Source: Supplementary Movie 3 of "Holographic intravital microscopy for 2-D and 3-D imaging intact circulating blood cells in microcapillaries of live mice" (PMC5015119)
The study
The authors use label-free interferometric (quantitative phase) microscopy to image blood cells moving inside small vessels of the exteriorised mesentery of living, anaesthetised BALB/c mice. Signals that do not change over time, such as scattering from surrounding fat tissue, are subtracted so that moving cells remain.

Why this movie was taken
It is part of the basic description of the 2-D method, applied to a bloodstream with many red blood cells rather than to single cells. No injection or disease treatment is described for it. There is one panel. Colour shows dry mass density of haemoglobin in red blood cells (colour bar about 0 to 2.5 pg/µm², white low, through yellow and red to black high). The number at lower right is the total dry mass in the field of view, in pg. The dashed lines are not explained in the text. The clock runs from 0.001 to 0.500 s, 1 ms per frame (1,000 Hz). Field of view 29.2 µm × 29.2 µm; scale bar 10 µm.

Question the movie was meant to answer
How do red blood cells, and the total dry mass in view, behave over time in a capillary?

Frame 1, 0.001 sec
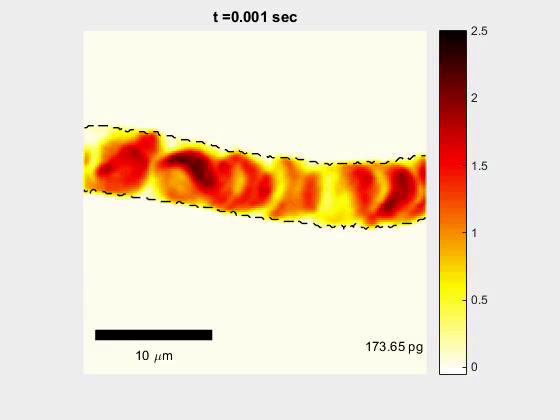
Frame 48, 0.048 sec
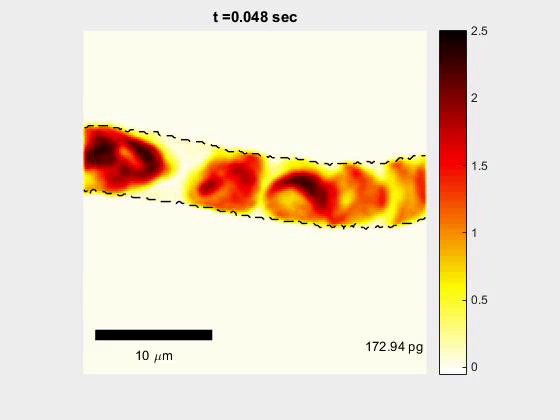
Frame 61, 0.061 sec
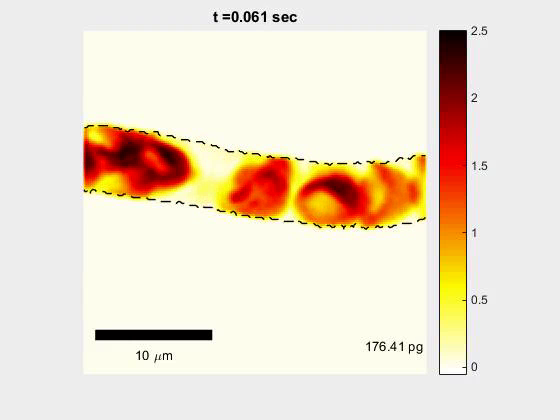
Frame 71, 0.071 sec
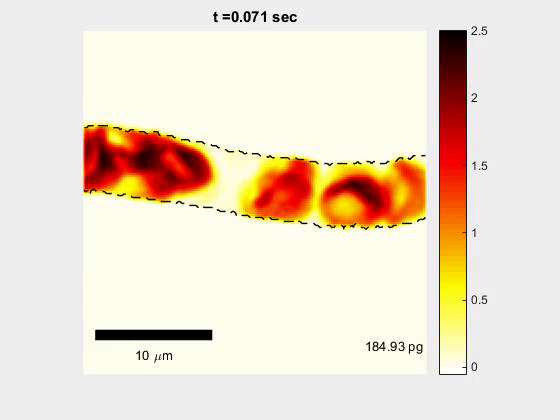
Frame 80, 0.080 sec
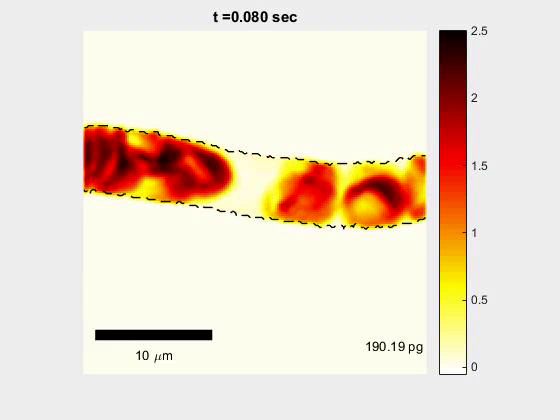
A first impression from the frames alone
Red-cell volume fraction looks far too high for a capillary. Displayed total mass stays above about 140 pg for most of the sampled frames and peaks near 203 pg. Using typical haemoglobin concentration (about 0.33 pg/fL), the peak is about 600 fL of cells. A round lumen 5.3 µm wide and 29 µm long holds about 640 fL. Even the 90 pg minimum would be near 40% cells. Other work usually finds capillary tube haematocrit below the systemic value. The lone disc reads about 17 to 18 pg, a plausible single-cell mass, so a gross scale error is not obvious. Possible causes are red-cell enrichment at an upstream branch, fluid loss in exteriorised tissue, a lumen deeper than it is wide, or a non-cell signal included in the total.

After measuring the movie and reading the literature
Red-cell crowding estimate hinges on vessel shape
For half a second this mouse capillary is well filled with red cells, but whether they take up about 45% or 64% of it depends on the vessel's unmeasured depth and on a wall position uncertain by a few tenths of a micrometre.

Red cells normally fill a smaller fraction of a capillary than of systemic blood, because they outrun the surrounding plasma. The first reader noticed that the mass printed here, divided by a round lumen, implies the opposite. The lumen's depth cannot be measured in this movie, so the true fraction stays undecided; what can be tested is whether the round-lumen number is trustworthy.

The arithmetic is right. Decoded colours reproduce the printed totals (52 checked, r = 0.9999). The total averages 151.6 pg and exceeds 140 pg in 71% of 500 frames. A round tube of the dashed width holds 672 fL, so cells would fill 68% on average. About 10 pg is a floor present without cells; without it the mean is 64%, with extremes of 36% and 87%.

The round-lumen number shows signs of strain. Some 1-µm slice is more than 100% full in 267 of 500 frames, and some 5-µm slice in 113. Yet this comes from one train out of six or seven; the others peak at or below 102%. Movie 2 is the better control: cells pass singly, mean packing is only 24–28%, objects weigh a normal 14.5 pg, and still 5–8 of 9–10 objects exceed 100%. Overfilling therefore does not need a crowded vessel. Movie 4 is equivocal: a tight edge gives over 120%, a loose edge about 80%.

A small error in wall position is enough. Moving each wall out by 0.2 µm in Movie 2, or 0.4 µm here, removes every over-full slice, and here lowers the mean to 49%. A scale-free bound, mean packing divided by densest packing, gives 44–53%. It depends on that one dense train, though; if its brightness is optical, the fraction could still be about 60%.

Other evidence is mixed. One disc and one train have sensible masses, against a gross scale error. A ridge count finds 24–30 cells where mass predicts more, but overlaps hide cells. Only about 129 µm of blood passed.

The paper shows this frame and its mass (Fig. 2d) and assumes cylindrical vessels for flow, but no figure gives a haematocrit. Uneven haematocrit between capillaries is known.

I conclude that a well-filled capillary is seen, but "far too high" is not shown. Underestimated lumen area is the likeliest reason (about 60%); true enrichment or fluid loss is untested, about 10%. Depth of this same vessel would decide.

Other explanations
1. Optical concentration or phase error in the one dense train, with round lumen and mass otherwise right; packing about 0.6. Fits that only 1 of 6–7 trains is over 100%. Against: excess persists over 5 µm, and Movie 2 shows it in most objects. About 20%.
2. Mass scale high by 10–30%. Against: lone disc about 14–16 pg, train about 70 pg for about 4 cells, paper mean 16.25 pg. Rests here on one disc and one train. About 10%.
3. True enrichment at an upstream branch, or fluid loss in exteriorised tissue, giving about 0.6. No evidence for or against in this file; overlaps rival 1 in the number it predicts. About 10% as main cause.
4. Non-cell signal: seen, about 10 pg floor; contributes but is too small alone.
5. Short sample: about 129 µm of blood, 6–7 trains; the mean is not a steady-state value.

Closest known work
PMC5015119 (opened): nearest; same movie and totals, never converted to volume fraction. What is left as new is only the conversion and its failure check, a methods caution rather than biology.
PMC7571285 (opened, passages): computes tube haematocrit as cell number x cell volume / channel volume in microchannels of known height, the quantity missing here.
PMC6750893 (opened, passages): mouse cortex and simulation; haematocrit differs between capillaries through unequal partitioning, so one dense capillary is expected.
PMC6721022 (opened, passages): tube haematocrit is below discharge haematocrit; model only.
PMC8353376 (opened, passages): dry mass by phase depends on the chosen refractive increment; smears.
Searches found no phase-imaging haematocrit of a mesenteric capillary; open-access titles and abstracts only.

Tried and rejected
My first draft said the excess repeats in 2 of 2 movies; Movie 4 depends on the edge threshold, so this is now 1 of 2. It also treated the scale-free ceiling as general; it rests on one train. Movie 9 silhouette width gave implausible values near 3 µm, not used. Independent cell count from ridges: 24–30 against about 34–44 expected from 550–653 pg passed / 16.25 and edge factor; this runs against the mass-based count, though overlapping cells merge. Time-mean line density falls from 4.95 to about 4.2 pg/µm left to right, partly different material, unexplained. Movies 5 and 7: too small and noisy, or no total mass. A Movie 4 run failed on plotting, redone. The paper was opened in the first batch, before pixel analysis was complete.

